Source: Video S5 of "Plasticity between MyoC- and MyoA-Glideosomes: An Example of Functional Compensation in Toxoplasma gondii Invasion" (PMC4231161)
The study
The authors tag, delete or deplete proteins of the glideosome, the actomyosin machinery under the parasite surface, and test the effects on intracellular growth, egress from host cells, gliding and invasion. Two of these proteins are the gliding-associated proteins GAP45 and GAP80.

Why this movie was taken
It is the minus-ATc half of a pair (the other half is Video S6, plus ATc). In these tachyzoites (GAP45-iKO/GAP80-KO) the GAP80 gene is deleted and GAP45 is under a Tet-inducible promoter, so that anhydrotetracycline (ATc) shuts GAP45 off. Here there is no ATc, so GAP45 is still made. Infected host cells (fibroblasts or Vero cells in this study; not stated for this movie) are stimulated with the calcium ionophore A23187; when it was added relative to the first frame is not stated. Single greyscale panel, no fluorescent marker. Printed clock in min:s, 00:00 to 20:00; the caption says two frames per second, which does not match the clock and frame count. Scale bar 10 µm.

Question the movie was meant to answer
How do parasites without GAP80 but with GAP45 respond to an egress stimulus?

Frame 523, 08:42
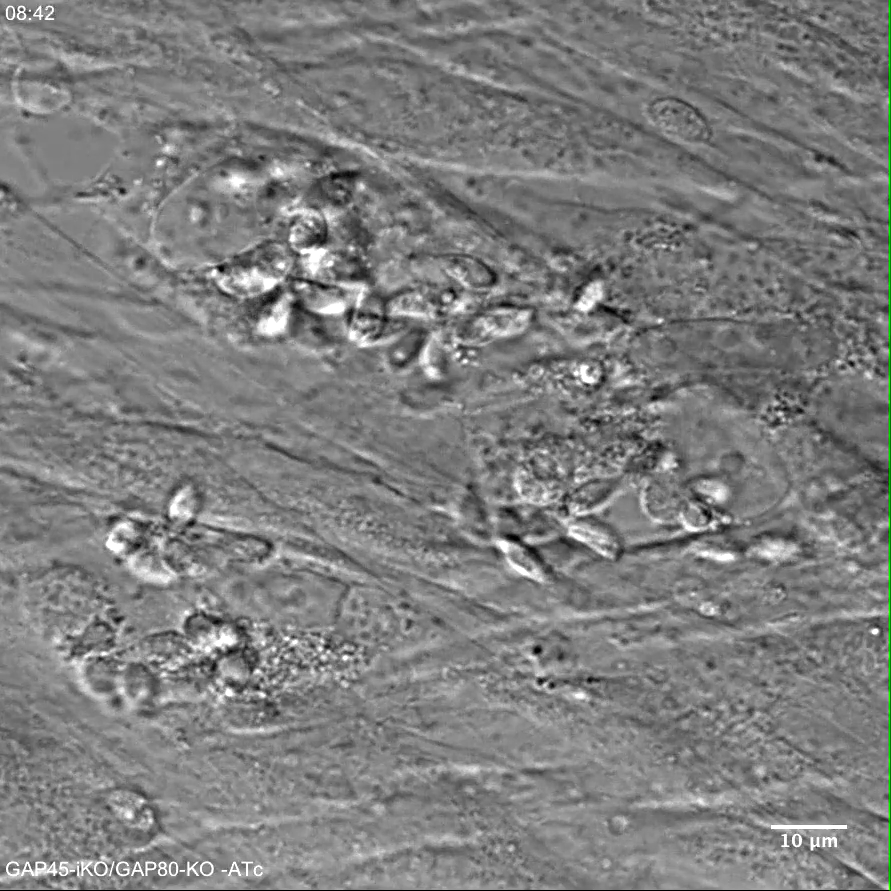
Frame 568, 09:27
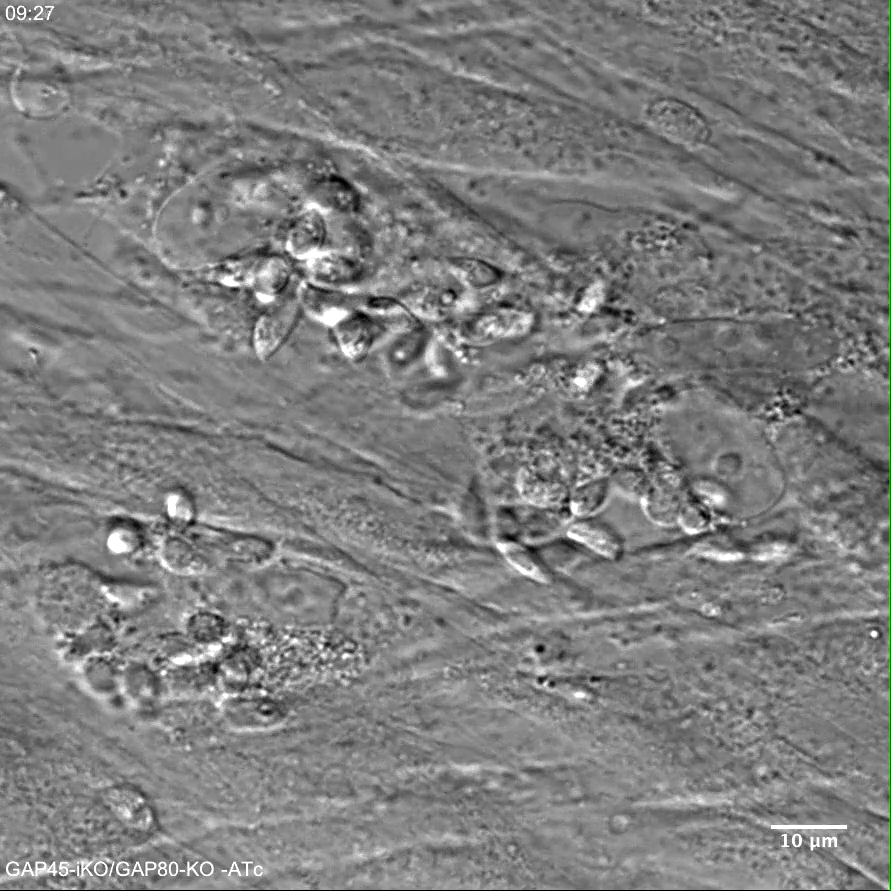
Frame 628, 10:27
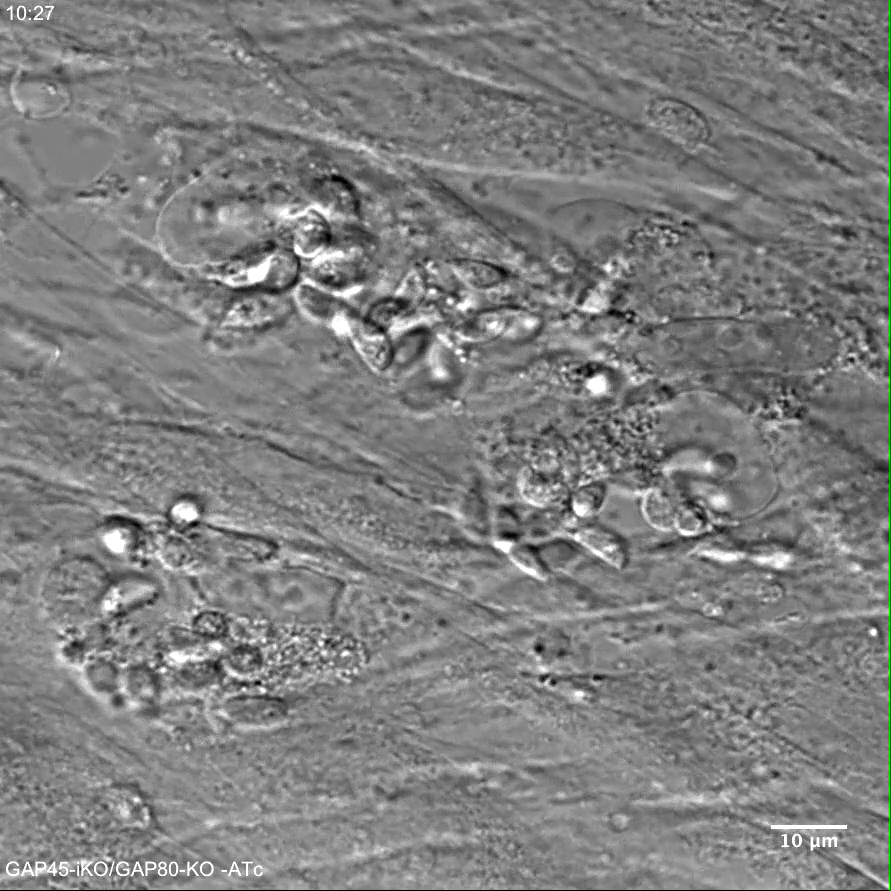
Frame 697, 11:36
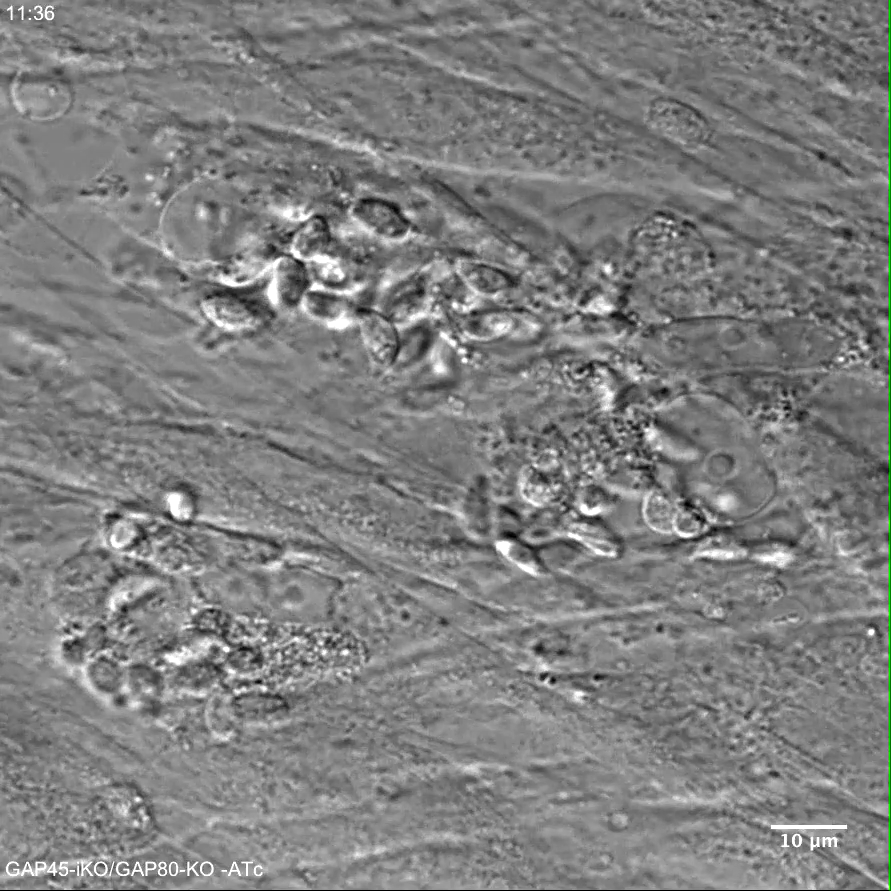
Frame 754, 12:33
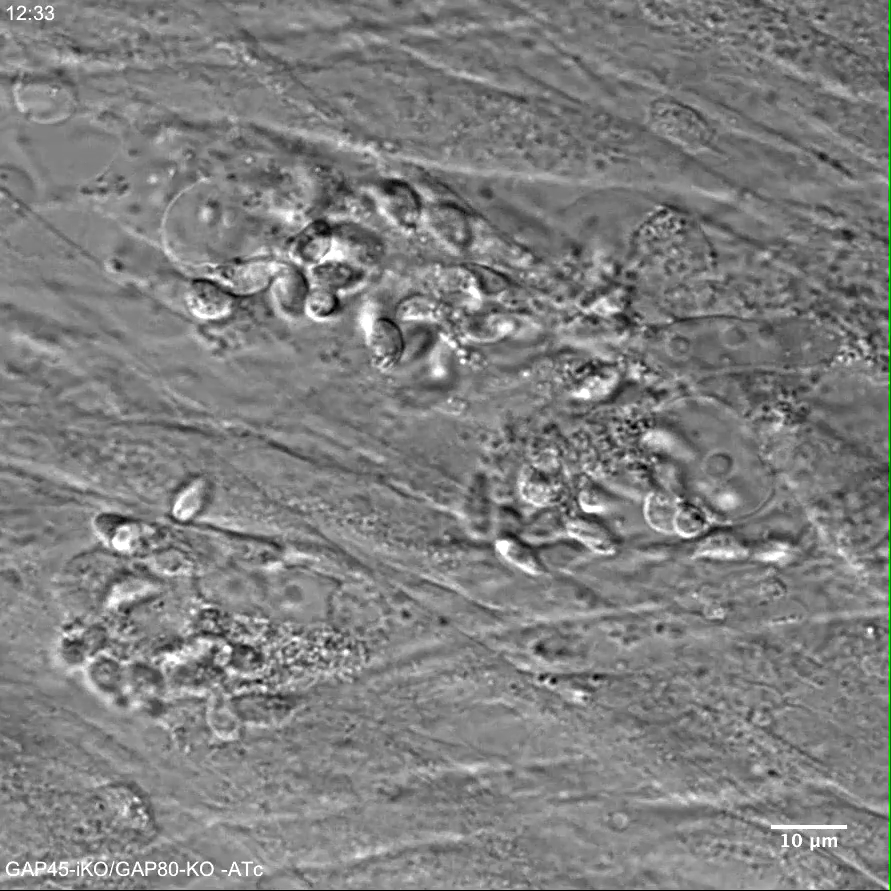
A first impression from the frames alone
One tethered tachyzoite twirls one way for over 12 minutes and speeds up about fivefold. Seen: the cell passes repeatedly through end-on, sideways and upright postures on a base that barely moves. My timed notes give about 75-80 s per turn near 08:00-10:30, 60 s near 11:00, 30 then 20 s by 12:33, and 12-15 s from about 13:00 to the end, clockwise throughout. Known: tachyzoites can twirl clockwise, upright on their posterior ends. Unexpected: the rate rises and then plateaus long after the calcium stimulus, when fading would be the simpler prediction. Inference: either the basal hold frees up like a bearing loosening, so an unchanged motor turns faster, or motor output or adhesin supply rises. GAP80 and MyoC normally sit at the basal pole, where this cell appears anchored, so their loss could alter basal grip, but nothing here shows that.

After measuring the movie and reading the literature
A spinning parasite speeds up as it exits
One Toxoplasma cell leaving its host spun for about 12 minutes of movie clock and became about seven times faster, with the largest speed-up coming as its rear end appeared to come clear of the host-cell edge; that this release caused the speed-up is untested.

Toxoplasma tachyzoites can stand on their posterior end and spin, which is called twirling. The source paper treats it as something parasites can or cannot do. Here one cell, in parasites lacking GAP80 but keeping GAP45, can be followed through a whole twirl. The cause of what it does could not be tested: neither force, calcium nor host membrane was imaged, and it is one cell.

The observation holds. The cell emerges at about 6:20-7:00 and stays to 20:00. Its turns last 76, 77, 61, 29, then about 20 s, then medians of 15, 10 and 12 s: 40 turns, about seven-fold faster at the peak. Forward turning beats backward in all five windows, though brief pauses or reversals after 15:10 are not excluded. Aliasing is unlikely because the period shortens in steps. The printed clock may be two-fold too slow; ratios do not depend on it.

The first reader missed a visible partner to the largest change. Until about 11:15 the base is an open neck running into the host-cell edge; by 11:27 it is a closed, rounded end. The turn ending then lasts 61 s and the next 29 s. Upright visible length rises from about 35 to 42 pixels, roughly 0.9 µm by the scale bar. The simplest reading is that the rear was held in the exit hole and its release cut the drag, a specific form of the first reader's "loosening bearing".

Several measurements limit this. The rate keeps rising after the visible release, from 29 to 10 s per turn. The turn before was already somewhat shorter. Tilted length rises gradually on both sides of the step, and a passing dip in width suggests some tilt or focus change. Of three turning cells followed, the target accelerates fully, a neighbour speeds up to about 28 s per turn without a visible release and then stalls, and a third remains slow. Rising motor output therefore stays a serious rival, and I put release at about 55%.

The GAP80 link is not supported: a constant genotype does not explain a change within one cell, GAP80-KO parasites egress normally, and MyoC stays at the basal ring without GAP80.

It is not replicated: 0 of 5 other movies show it, but none is a fair test. Fig 8, Fig S5 and the passages read do not time twirling. The nearest papers opened classify or model twirling without following its rate through egress in the passages read. Interest is moderate.

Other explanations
1. Rising motor output or adhesin supply (30% as main cause). For: the rate keeps rising after release; 2 of 3 followed cells speed up at overlapping times. Against: the third cell is slow while the target is fastest, the neighbour stalls, and the largest change coincides with a change at the base. No calcium or secretion readout.
2. Tilt, cone angle or focus changed and the length step is apparent only (about 10%). For: the width dip. Against: closed base outline, and the length gain holds in upright and tilted postures. It would not explain the rate.
3. Loss of GAP80 altering basal grip (under 5% as cause of the change). A constant genotype does not by itself explain a change within one cell; whether it sets the conditions is untested. GAP80-KO parasites egress normally and MyoC and IAP1 stay at the basal ring in GAP80-KO, so the finder's loss of MyoC is not supported.
4. Aliasing, clock or frame-interval artefact, or cell swap (under 3%): stepwise shortening, same order, one cell tracked, slow cell in the same frames.

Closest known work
Nearest opened: PMC2858701 (passages). TgROM4-depleted tachyzoites mostly twirl on their posterior ends. Same: posterior twirling, linked to adhesin shedding. Differs: motility classes in about 1 min videos; no rate over time and no exit hole in the passages read.
PMC11631758 (passages): model of actin flow, twirling from vortical F-actin polarity at the posterior; one cell switches modes within minutes. Differs: no acceleration within a twirl and no egress constraint in the passages read.
PMC4231161 (source, passages): twirling during induced egress, not timed.
PMC5242020, PMC3906025, PMC11934331, PMC9181098: search openings only, not opened.
Left as new: the rate history of one twirl through egress and its coincidence with rear release. Leads from memory, not found by search and not tested: Håkansson et al. 1999 on twirling, and later work on tachyzoites rotating to close the entry vacuole; either might contain twirl rates.

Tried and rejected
Centroid-angle and PCA phase tracking: clear in the first turns, unreliable later; replaced by hand-read end-on times and a phase model.
Per-pixel spectral maps: the map failed its own positive control (it missed the late target cell), so empty maps of other movies are not counted as absence; montages used instead.
Lower-left neighbour as replicate: no clear full turn at 8:00-9:10; end-on at about 9:24, 9:57, 10:24, 10:54, 11:20, 11:47 (intervals 26-33 s); irregular after another cell leaves beside it; stopped by about 17:20. Its base is hidden, so it cannot test release, and its speed-up counts partly for a shared cause.
+ATc movies: fraction of pixels with median 6 s change above threshold 0.0000-0.0001 in S4/S6 and 0.012-0.016 in S5 (magnifications differ): movement needs GAP45, but this says nothing on acceleration.
Matched-posture length in more frames per turn, and a 1 s frame rate: not possible with the decoded frames and no calls left.

